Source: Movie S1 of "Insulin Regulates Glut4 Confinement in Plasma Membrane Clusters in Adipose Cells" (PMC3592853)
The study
The authors image GLUT4 in isolated rat adipose cells (primary cells from epididymal fat pads), with and without insulin, using TIRF microscopy, which lights mainly the membrane next to the coverslip, combined with single-molecule imaging.

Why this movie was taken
To view single GLUT4 molecules and the bulk GLUT4 distribution at the same time. Cells were co-transfected with HA-GLUT4-EOS and HA-GLUT4-GFP. EOS is a photoswitchable tag that changes from green to red emission after 405 nm light. Left panel, green: HA-GLUT4-GFP plus non-activated HA-GLUT4-EOS (conventional TIRF). Middle panel, red: HA-GLUT4-EOS molecules that have been activated; activation is meant to be sparse. Right panel: apparently the overlay of both channels. The insulin state and the timing of activation pulses are not stated for this movie. 120 frames; the printed clock runs from 0.0 to 23.8 s, about 0.2 s per frame. Scale bar 5 µm.

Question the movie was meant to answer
Where in the plasma membrane do activated GLUT4 molecules appear, and how, if at all, do they move relative to the bulk GLUT4 signal?

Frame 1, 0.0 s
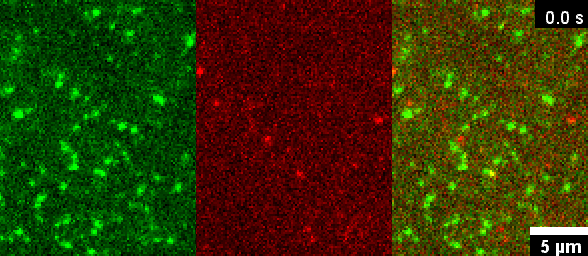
GLUT4 is the insulin-responsive glucose transporter of fat cells, a twelve-pass membrane protein that shuttles between internal storage vesicles and the plasma membrane. In adipocytes generally, insulin speeds vesicle docking and fusion, which delivers GLUT4 to the surface, and endocytosis takes it back. From other work, surface GLUT4 occurs both as dispersed molecules and as clusters, some associated with clathrin. Following single EOS-tagged molecules against the whole population tests whether a transporter stays in a cluster, diffuses freely, or exchanges between the two.

At this moment the bulk GLUT4 (GFP plus unactivated EOS) is spread unevenly over the membrane facing the coverslip: dozens of bright puncta, some elongated or joined in short arcs, stand over a dimmer diffuse signal. The puncta could be clusters within the membrane or vesicles just beneath it, since TIRF illuminates both; the haze probably includes dispersed GLUT4 along with background. Activated EOS is already sparse, with only a handful of faint spots, consistent with single or very few molecules. One coincides with a bulk punctum, another lies at the edge of a cluster, and at least one, near the side of the field, has no obvious punctum under it. A single frame cannot show whether any of them move, and the insulin state is unknown.

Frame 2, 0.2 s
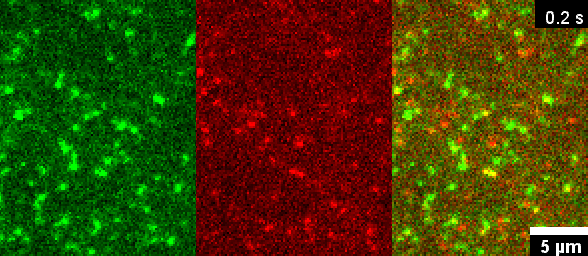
A batch of GLUT4-EOS molecules has probably just been photoconverted. The few earlier spots are joined by a few dozen across the whole field within one 0.2 s step, while the bulk GLUT4 puncta keep essentially the same layout. Vesicle fusion would be unlikely to deliver transporters everywhere at once without changing the bulk pattern, so these are most likely GLUT4 molecules already at or just beneath the membrane that a 405 nm pulse made visible. The overall activated-channel haze also rises, perhaps from fast-diffusing or deeper EOS, or from light of the pulse itself.

The newly visible molecules sample both populations. Some coincide with bulk puncta, while several bright ones lie between them, supporting a dispersed GLUT4 pool alongside the clusters. Several earlier spots remain near their original positions, including the one on a bulk punctum, now brighter and elongated, perhaps because neighbouring molecules were activated there. One step is too short to separate confined from slowly diffusing molecules.

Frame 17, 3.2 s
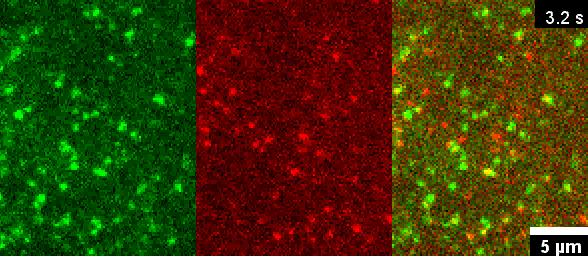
GLUT4 molecules behave heterogeneously over these 3 s: some are held in place and others probably move, within a bulk pattern that mostly keeps its layout. Several arcs and elongated patches dim or break into separate spots, perhaps through bleaching or loss of material from the evanescent field. One bulk punctum is new: it appears in place between 2.4 and 2.8 s, beside a row of older puncta, and stays to 3.2 s with no spreading halo. A GLUT4 vesicle arriving from below and docking would fit; so would fusion that retains GLUT4 at the site, the main basal mode in other work (PMC10600063), since nothing here reports fusion itself.

One activated EOS signal stays on its bulk punctum throughout, consistent with molecules retained in a cluster or a docked vesicle. Another, with no clear punctum beneath it, fades and reappears at nearly the same place, suggesting blinking of a stationary molecule, although replacement is possible. So staying put does not require a visible bulk cluster. A brighter signal between puncta shifts by less than about 1 µm and changes shape, which could be slow or confined diffusion or several overlapping molecules blinking. Many fainter spots appear, vanish or shift too far to link reliably.

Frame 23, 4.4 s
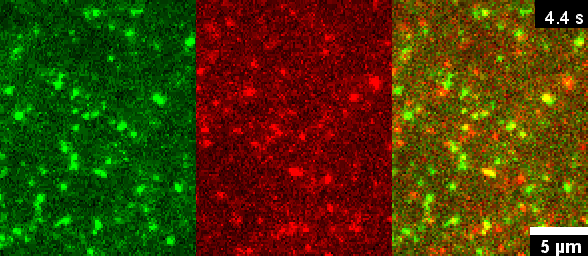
A second batch of GLUT4-EOS has probably just been photoconverted. From 3.2 to 4.2 s the activated population stays sparse, then in the last 0.2 s many spots and a brighter haze appear across the membrane. The bulk GLUT4 puncta keep their layout, so simultaneous vesicle delivery is again unlikely. One bright new signal sits on a bulk punctum where only a faint spot was seen before; another, nearby, has no obvious punctum beneath it, so both pools are sampled again.

Before this, the activated signal on the bulk punctum remained anchored in every frame. The signal between puncta tightened and then stayed within a few tenths of a micrometre, so its earlier displacement may reflect overlapping emitters rather than steady diffusion. This strengthens the case for confinement without a visible cluster, perhaps by cytoskeletal or small clathrin structures. By contrast, a signal farther from these wandered by roughly half a micrometre between frames and then faded, consistent with a diffusing GLUT4, although blinking neighbours could mimic this.

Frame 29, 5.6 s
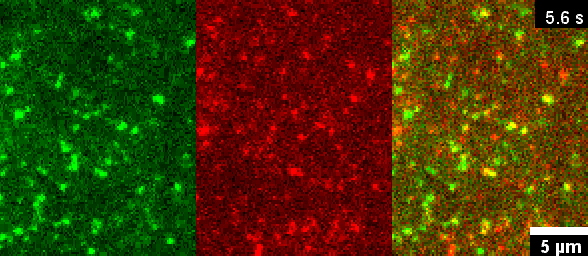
The two GLUT4 pools begin to separate by mobility in the 1.2 s after the second batch lit up. The activated signal newly seen on a bright bulk punctum stays registered with it, though its brightness fluctuates, as does the longer-followed anchored signal elsewhere. On one of a pair of neighbouring bulk puncta, the punctum itself shifts about 0.3 µm after 5.0 s and its activated signal shifts with it, so GLUT4 there probably travels with its cluster or vesicle. By contrast, a bright activated signal off any obvious punctum takes steps of about 0.3 µm, strays about 1 µm by 5.4 s and turns back. That fits slow or loosely confined diffusion of dispersed GLUT4 better than transport along a track.

Off-cluster molecules are not uniformly mobile: another signal without a clear punctum holds its place for most of the interval before weakening. Elsewhere, activated signals are crowded and briefly line up in bands that the bulk GLUT4 does not mirror, probably chance groupings.

Most bulk puncta keep their layout, but one elongated cluster gathers by 4.8 s into a compact spot about twice as bright at its centre, while the summed signal around it rises much less. Local condensation of GLUT4, or a vesicle coming closer to the membrane, could cause this; no fusion burst is evident.

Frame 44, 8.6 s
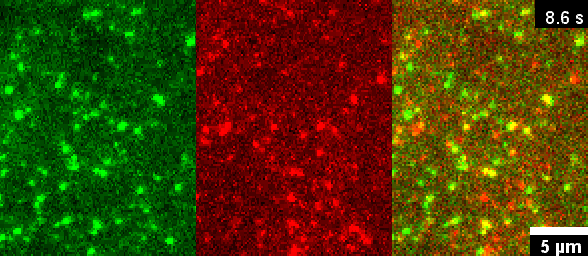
GLUT4 mobility keeps separating into classes over these 3 s, and one bulk body begins to travel. Activated molecules on the two most clearly matched bulk puncta stay in register while their brightness fluctuates. A third punctum, one of a neighbouring pair, shifts by about 0.2 µm and its activated signal follows the same path, so these molecules are probably bound to a cluster or vesicle that itself can move a little. In contrast, a bright activated signal away from obvious puncta wanders within roughly 1 µm, reversing direction and ending less than about 1 µm from its start. That favours slow or confined diffusion in the membrane over directed transport, if it is one molecule.

The compact bulk body that had brightened at a cluster leaves it after 5.8 s and creeps about 0.9 µm by 8.6 s, still compact, while dimmer GLUT4 stays behind. It carries little activated signal. A GLUT4 vesicle moving just beneath the membrane fits best, although a mobile membrane cluster is possible.

At 8.6 s the activated signal and haze jump again within one 0.2 s step, probably a third photoconversion 4.2 s after the second. The bulk haze brightens in the same frame, which points to the light pulse rather than delivery. Other bulk puncta persist and no fusion burst is seen.

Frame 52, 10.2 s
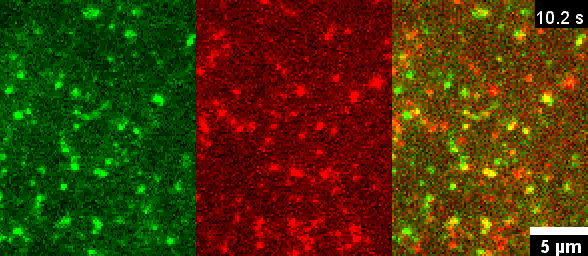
GLUT4 retained at bulk puncta stays put over these 1.6 s, while the travelling bulk body comes to rest. It steps about 0.6 µm between 8.6 and 8.8 s, settles by 9.2 s about 1.7 µm from the cluster it left, and then stays put, still compact and about as bright. That looks like a GLUT4 vesicle becoming tethered; in rat adipocytes, insulin is known to regulate the immobilisation and tethering of such vesicles (PMC10600063). Fusion with dispersal would have spread or lost the signal.

Activated signal remains registered with three bulk puncta throughout. One of those puncta dims in the bulk channel while its activated spot persists, so bleaching or slight withdrawal from the evanescent field is possible, but its GLUT4 has not simply dispersed.

Away from obvious puncta, a bright signal near the edge of the field strays, then returns past its start, and another creeps less than about 1 µm beside an anchored site. Both fit slow or loosely confined diffusion better than directed transport. The bright patch present between puncta at 8.6 s breaks into smaller, shifting spots, supporting overlapping emitters rather than a stable cluster. By 10.0 s a new activated signal appears off any clear punctum, by diffusion, blinking or stray activation.

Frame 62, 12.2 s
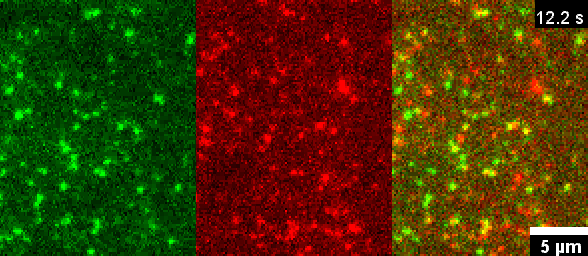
GLUT4 outside visible clusters is often held in place too, so bulk puncta are not the only sites of retention. Over these 2 s at least three activated signals without a clear punctum beneath them reappear at essentially the same spots, flickering in brightness. Small clathrin structures, cytoskeletal corrals or clusters too faint to see could hold them. The 8.6 s split into clustered-retained and dispersed-mobile GLUT4 was therefore too simple.

Two neighbouring bulk puncta keep their activated signals in register, but one of the two goes dark for a single frame at 11.4 s and returns in place. A complete dropout and recovery suggests one or very few blinking EOS molecules held there. On another punctum the activated signal weakens by 12.2 s while the bulk punctum remains, so bleaching or blinking is likelier than loss of the cluster.

Mobile molecules remain too. A bright signal near the field's edge holds until about 11.2 s, shifts roughly 1 µm toward a bulk punctum by 11.8 s, and overlaps that punctum's flank at 12.0 s. At 12.2 s the flank is empty and a broad activated patch lies on the other side, about 1.5 µm away. A weaker signal had already been on that side at 10.6 to 11.2 s, so a crossing is not established. The bulk layout barely changes, and no vesicle fusion is evident.

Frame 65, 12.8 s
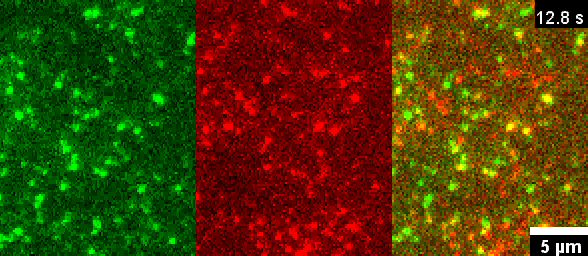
A fourth batch of GLUT4-EOS has probably just been photoconverted. At 12.8 s activated spots and haze rise across the membrane, again about 4.2 s after the last batch, while the bulk puncta keep their layout. The bulk channel brightens by about an eighth in the same frame; violet light may have returned some GFP or EOS from dark states, so this is not good evidence of GLUT4 delivery.

The broad patch beside the bright bulk punctum near the field's edge offers at most a weak capture event. At 12.4 s the patch stretches toward the punctum, whose own activated signal rises by about a quarter, and by 12.6 s the patch has faded while the punctum's signal persists. However, that punctum already carried strong activated signal at 12.2 s and only returns to its usual level, so residents that fluctuate plus bleaching or departure of the patch explain this better than a molecule joining.

The two neighbouring puncta keep their activated signals in register throughout. One signal without a clear punctum holds until 12.6 s, then dims and spreads among new emitters.

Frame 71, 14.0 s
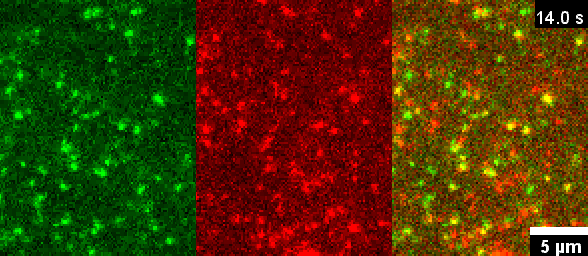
Most GLUT4 at bulk puncta stays trapped over these 1.2 s, while a transporter outside them roams. Activated signal remains registered with the edge punctum and the two neighbouring puncta in every frame. Two further puncta nearby also keep activated signal on or very close to them, so retention extends to several clusters or docked vesicles.

Away from clear puncta, a bright signal barely moves until 13.0 s, shifts, pauses with a slight backtrack, then moves on, ending roughly 1 µm from its start. This uneven path suits diffusion in the membrane, though crowded emitters make the link uncertain. In contrast, another off-punctum signal fades at 13.0 s, returns at the same spot by 13.2 s and stays, most simply a blinking, confined molecule. A third holds until 13.6 s, then disappears, probably by bleaching or blinking.

The bulk haze dims again while nearly all its puncta keep their places, which favours a photophysical cause for the brightening at 12.8 s. One dim bulk punctum is the exception and fades out between about 12.8 and 13.6 s. Bleaching, withdrawal of a vesicle from the membrane or uptake could each cause that; no fusion is evident.

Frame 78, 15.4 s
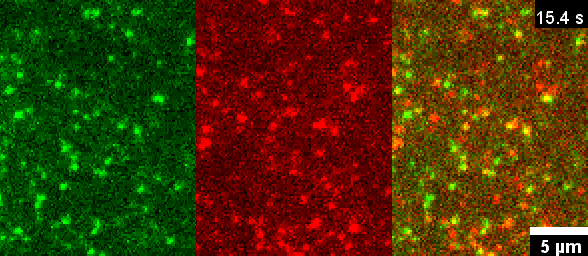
Dispersed GLUT4 keeps showing both behaviours, held and wandering, while cluster-associated GLUT4 stays put. The two neighbouring bulk puncta keep their activated signals in register in every frame. Another punctum holds its signal while the band of spots beside it breaks up, though that signal weakens by 15.4 s.

Between puncta, a small activated spot stays within a few tenths of a micrometre throughout, again indicating confinement without a visible cluster. Elsewhere, a signal strays by up to about 1 µm and comes back close to its start, which fits confined diffusion if it is one molecule. An elongated signal splits by 14.4 s, so it was probably two or more overlapping emitters.

Activated signal beside the edge punctum broadens from 15.0 s, while the bulk punctum stays compact. Dispersed GLUT4 diffusing close to the cluster, a molecule leaving it, or a blinking neighbour could each explain this; neither capture nor escape is established. The bulk layout hardly changes, and no fusion is evident.

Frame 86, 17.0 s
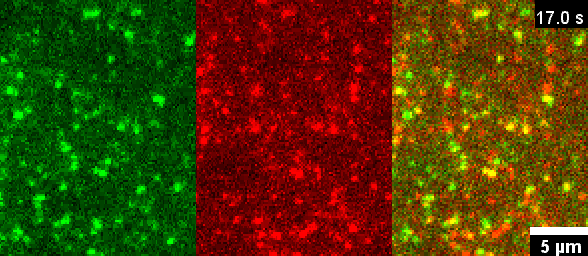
A fifth batch of GLUT4-EOS has probably just been photoconverted. At 17.0 s activated spots and haze rise across the membrane, about 4.2 s after the last batch. The bulk signal also brightens slightly, as at 12.8 s, so this is again better explained by violet light than by GLUT4 delivery.

Before this, cluster-associated GLUT4 remains held: the two neighbouring bulk puncta keep their activated signals in register, apart from one weakening at 16.0 s and recovering in place. Another punctum has activated signal on or close to it throughout, spreading faintly at 16.8 s before brightening with the new batch.

At the edge punctum, the broadened signal contracts onto the cluster at 16.0 s, then stretches again by 16.2 s. That reversal favours a resident plus a blinking or locally diffusing neighbour over lasting escape. Off clear puncta, one bright spot vanishes by 15.6 s, probably by bleaching, blinking or moving away. Another may shift by under 1 µm between 16.4 and 16.8 s, but crowding makes the link uncertain. No fusion is evident.

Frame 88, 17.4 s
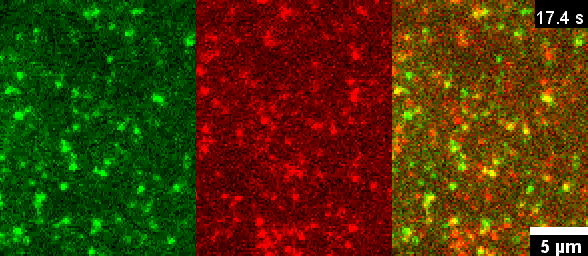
The freshly activated GLUT4 pool is thinning and rearranging, while molecules in several clusters stay put. Activated and bulk haze both dim after 17.0 s and the bulk puncta keep their layout, supporting the photoconversion reading of that brightening.

The two neighbouring bulk puncta keep their activated signals in register. On another punctum, near the middle of the field, a compact bright signal flattens by 17.2 s and becomes a diffuse patch by 17.4 s, although the bulk punctum stays compact. Nearby dispersed GLUT4 spreading out, blinking neighbours or partial bleaching could each cause this; release from the cluster is not shown.

Away from clear puncta, one signal barely moves until 17.2 s, then may shift by somewhat under 1 µm, while another bright spot is gone by 17.2 s. A band between puncta also breaks up as a patch beside it grows denser, probably reflecting changing overlap among emitters. These fast changes without bulk rearrangement fit membrane diffusion plus blinking better than vesicle fusion.

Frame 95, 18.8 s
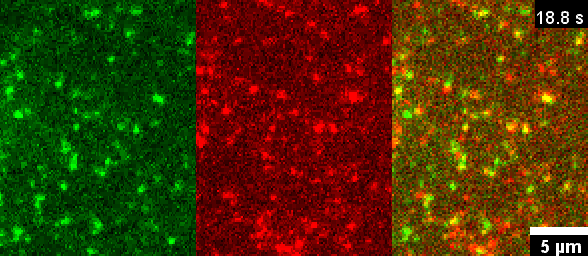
GLUT4 held at clusters and GLUT4 roaming beside them coexist over these 1.4 s, and one roaming molecule may have associated with a cluster. An elongated activated signal appears about 1 µm from a bulk punctum at 17.6 s, moves most of the way to it by 17.8 s, then stays within about half a micrometre, overlapping it at 18.6 s and sitting slightly off it at 18.8 s. Transient capture would fit, but so would loose confinement nearby or several blinking emitters. The bulk punctum looks somewhat brighter, though within its usual flicker.

The two neighbouring puncta keep their activated signals in register. At the edge punctum the signal broadens at 17.8 s and recompacts by 18.4 s, again favouring a resident plus a changing neighbour. Another signal between puncta may drift over 1 µm after 18.0 s before fading. Near mid-field, activated signal largely fades while the bulk punctum persists, so bleaching, blinking or escape is likelier than cluster loss. No fusion is evident.

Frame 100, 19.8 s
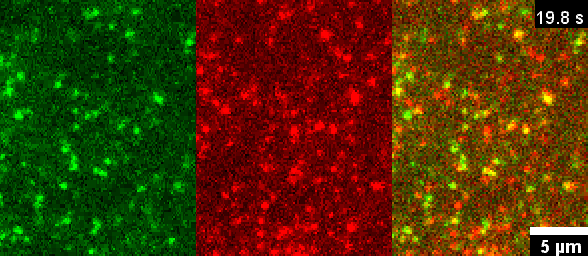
GLUT4 in clusters remains held while dispersed GLUT4 keeps splitting into tethered and wandering molecules. The edge punctum and the two neighbouring puncta retain their activated signals in every frame. A paired punctum below them keeps a faint signal that strengthens by 19.8 s, which could be a resident recovering from a dark state or an additional molecule.

Possible capture looks weaker now. An activated signal just off a bulk punctum, probably the earlier candidate, stretches away at 19.2 s and breaks into faint spots, while the bulk punctum stays in place. Brief association, or several blinking emitters, fits better than stable incorporation.

Away from clear puncta, one spot appears at 19.0 s and stays within about half a micrometre, again indicating confinement without a visible cluster. Another, beyond the edge punctum, shifts toward it by 19.2 s, then reverses and moves over 1 µm away, consistent with membrane diffusion if it is one molecule. No fusion is evident.

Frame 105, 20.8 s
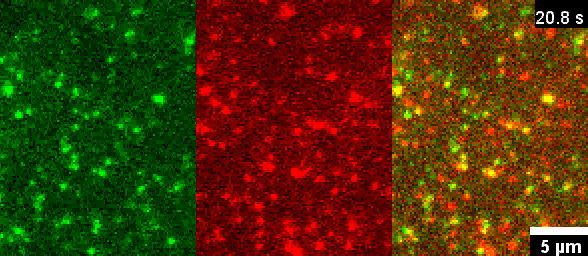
Local GLUT4 behaviour still ranges from held to wandering, while one bulk punctum briefly fluctuates. The edge punctum and the two neighbouring puncta keep activated signal in every frame; in the neighbouring pair, one signal stretches at 20.4 and 20.8 s, probably from an overlapping molecule beside it. Signal on the paired punctum below strengthens again at 20.4 s, after dimming, and a punctum near the top loses and regains its activated signal in place, fitting blinking residents.

Next to the neighbouring pair, a signal without a clear punctum wanders within about 1 µm and reverses, again favouring confined diffusion. Another holds until 20.6 s; a spot over 1 µm away at 20.8 s could be it escaping, but that is fast enough that a different molecule is as likely.

At the opposite side of the field, dim bulk GLUT4 trails from a bulk punctum at 20.0 to 20.4 s and forms a faint separate spot nearby. By 20.6 to 20.8 s the punctum is more compact and about a fifth brighter, with the strong activated signal it already carried at 19.8 s. The gain is barely beyond its usual flicker, so a vesicle or cluster taking up material is possible but weakly supported; no spreading burst shows fusion.

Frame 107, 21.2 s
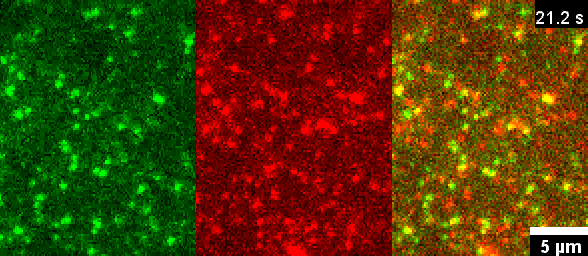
A sixth batch of GLUT4-EOS has probably just been photoconverted. Activated signal and haze rise across the membrane at 21.2 s, again about 4.2 s after the last batch, while the bulk signal brightens over an unchanged layout, so delivery of new GLUT4 remains an unlikely cause.

Retention at a cluster is not permanently visible. In the neighbouring pair, the activated signal centred on one punctum falls at 21.0 s and is under half its usual strength by 21.2 s, while its partner keeps its signal. The punctum near mid-field also drops to about half at 21.2 s. All three bulk puncta persist, so bleaching, blinking or escape of a few molecules fits better than loss of the clusters. The edge punctum stays marked, a little weaker.

Outside clear puncta, one signal keeps its place while another may shift by about half a micrometre, though new emitters make that link uncertain. Over the neighbouring pair, the elongated group splits, then becomes a bright arc lying over and beside both puncta, most likely residents of the pair plus overlapping molecules next to them.

The punctum that seemed to gain material at 20.8 s is dimmer again, which weakens the merging or vesicle-approach reading.

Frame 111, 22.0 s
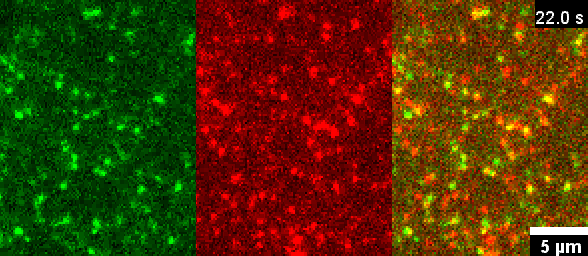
GLUT4 stays retained at several clusters or docked vesicles as the sixth activated batch settles. The bulk haze falls back while its puncta keep their layout, again favouring a photophysical rise at 21.2 s. The brightest co-labelled punctum and one near the top keep activated signal in every frame.

The bright arc keeps its place because it is built on the neighbouring pair of bulk puncta. Activated signal is present on both from 21.4 to 22.0 s, including the one that had faded, so its molecules recovered in place, most simply from a dark state, or were newly activated there. Side spots that come and go around the pair are probably dispersed molecules close to the clusters.

Another punctum gives a more transient signal: it brightens on the cluster at 21.4 s, spreads beside it, and shrinks to a small spot by 22.0 s, although the bulk punctum persists. A molecule passing through or leaving the cluster would fit, but so would blinking residents and neighbours.

About 1 µm from a different punctum, an off-cluster signal stays within a few tenths of a micrometre from 21.6 s, once more suggesting confinement without a visible cluster. No fusion is evident.

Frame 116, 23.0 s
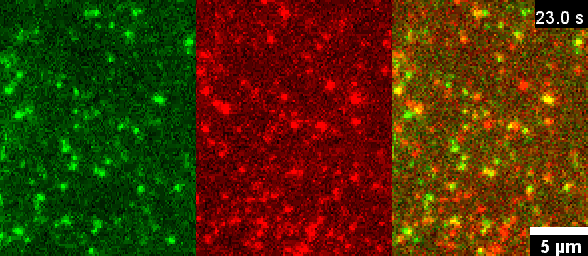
GLUT4 keeps its mixture of cluster retention and confinement beside clusters, as the latest activated batch becomes sparser. The brightest co-labelled punctum holds activated signal in every frame. On a mid-field bulk punctum the activated signal brightens in place to 22.8 s, then flattens and weakens by about a quarter. Signal on another punctum about 2 µm away disappears as this one peaks, but crossing that gap in 0.2 s would be very fast for a membrane protein, so blinking or overlapping emitters explain it better than transfer and capture.

The bright arc over the neighbouring pair resolves into separate emitters: besides the pair's own signals, one more than 1 µm beyond them is bright from 22.2 to 22.8 s. The pair's signals now flicker. One almost disappears for a single frame at 22.6 s and returns in place, while its partner's falls to about half by 22.8 s, although both bulk puncta remain. Few emitters blinking or bleaching would explain this without any loss of the clusters.

Away from clear puncta, a signal jitters within about half a micrometre for the whole second. Another remains beside, not on, a bulk punctum, so GLUT4 can linger near a cluster without visibly joining it. The bulk layout persists, and no fusion is evident.

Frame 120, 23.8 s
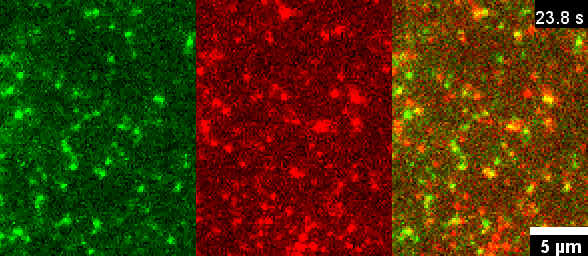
GLUT4 ends the movie as it has behaved throughout: held at many clusters or docked vesicles, with dispersed molecules held or roaming between them. The brightest co-labelled punctum keeps activated signal in every frame. The mid-field punctum, whose signal had flattened by 23.0 s, also stays marked and is compact and bright again by 23.8 s, so that weakening was probably blinking of residents rather than escape.

In the neighbouring pair, one activated signal stays in place and broadens, while its partner's has fallen to less than half its earlier strength by 23.6 to 23.8 s, although both bulk puncta remain. The extra emitter beyond the pair shifts slightly and fades. Bleaching or blinking explains these losses more simply than molecules leaving or crossing the gap to merge.

Away from clear puncta, one spot jitters within about half a micrometre, and the elongated signal lingering beside a bulk punctum breaks into smaller spots by 23.4 s, so it probably held several emitters. The bulk layout persists without clear fusion. Retention thus exists both on and off visible clusters, but exchange between the pools remains unproven, and the insulin state is unknown.

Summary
GLUT4 moves between intracellular vesicles and the adipocyte plasma membrane; in other work, insulin favours its surface delivery and its dispersal from clusters (PMC10600063). Here the bulk GLUT4 forms puncta, either membrane clusters or vesicles just beneath; 68 of 69 present at the start are still there at 23.8 s. Activated GLUT4-EOS rises abruptly at 0.2, 4.4, 8.6, 12.8, 17.0 and 21.2 s, and the bulk haze brightens by roughly a tenth or more in the same frames and then relaxes. That exact 4.2 s spacing points to repeated photoconversion, not delivery. Each batch fades only partly before the next, so the initially sparse population becomes crowded.

Activated signal stays for seconds on many bulk puncta, including the brightest co-labelled one, almost continuously from 4.4 s. Between puncta, some spots stay confined within a few tenths of a micrometre, while others wander over about 1 µm and reverse. Possible capture near 17.6–18.8 s was not sustained. Two bulk events stand out: a new punctum appears in place at 2.4–2.8 s and stays, and a compact body leaves a cluster after 5.8 s, travels about 1.7 µm and stops by 9.2 s. No fusion burst was visible, but nothing here reports fusion that retains GLUT4.

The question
Partly answered. About a third of activated spots lie on bulk puncta, against about 7% expected by chance. Of 76 sites where activated signal persists, 37 lie on puncta and 32 lie more than 0.7 µm from any clear punctum, so retention is not limited to visible clusters. Signal on the neighbouring pair stays in register from about 5.4 s until it flickers and weakens after 21.0 s, and where one of these puncta shifts at 5.0–7.2 s the activated signal shifts with it. Off-punctum signal is mixed: several spots hold position, whereas others move, notably one with steps of about 0.3 µm per 0.2 s from 4.4 to 11.2 s that stays within about 1.3 µm of its start. Apparent wandering is more than twice as common as when frame order is scrambled, so much of it is real. Crowding, blinking and 0.2 s sampling still prevent secure single-molecule tracks or proof of cluster exchange. Insulin's effect cannot be judged.

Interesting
1. Bulk puncta differ in activated GLUT4. A bright one near the side opposite the brightest co-labelled punctum shows activated signal in only about a tenth of frames, less than random off-punctum sites, whereas its equally bright counterpart shows it in nearly all. It could hold mostly GFP-tagged GLUT4 or lie deeper. Confidence is high for the difference, low for its cause. Surface HA labelling, tag swapping and varied TIRF angle would test this.

2. GLUT4 is confined without visible clusters, at some sites for almost the whole movie. Small clathrin structures or cytoskeletal corrals could hold it. Confidence is high for confined signal, low for mechanism and for it being one molecule throughout. Sparser activation, faster tracking with a clathrin marker, and actin disruption would help.

3. The travelling bulk body gathers at a cluster by 4.8 s, creeps away after 5.8 s, steps 0.6 µm at 8.6–8.8 s, then stays put to the end, compact and with little activated signal. This looks like a GLUT4 vesicle that moves and is tethered. Confidence is high for the movement, moderate for a vesicle. A microtubule marker and a pH-sensitive fusion reporter would show how it travels and whether it fuses.

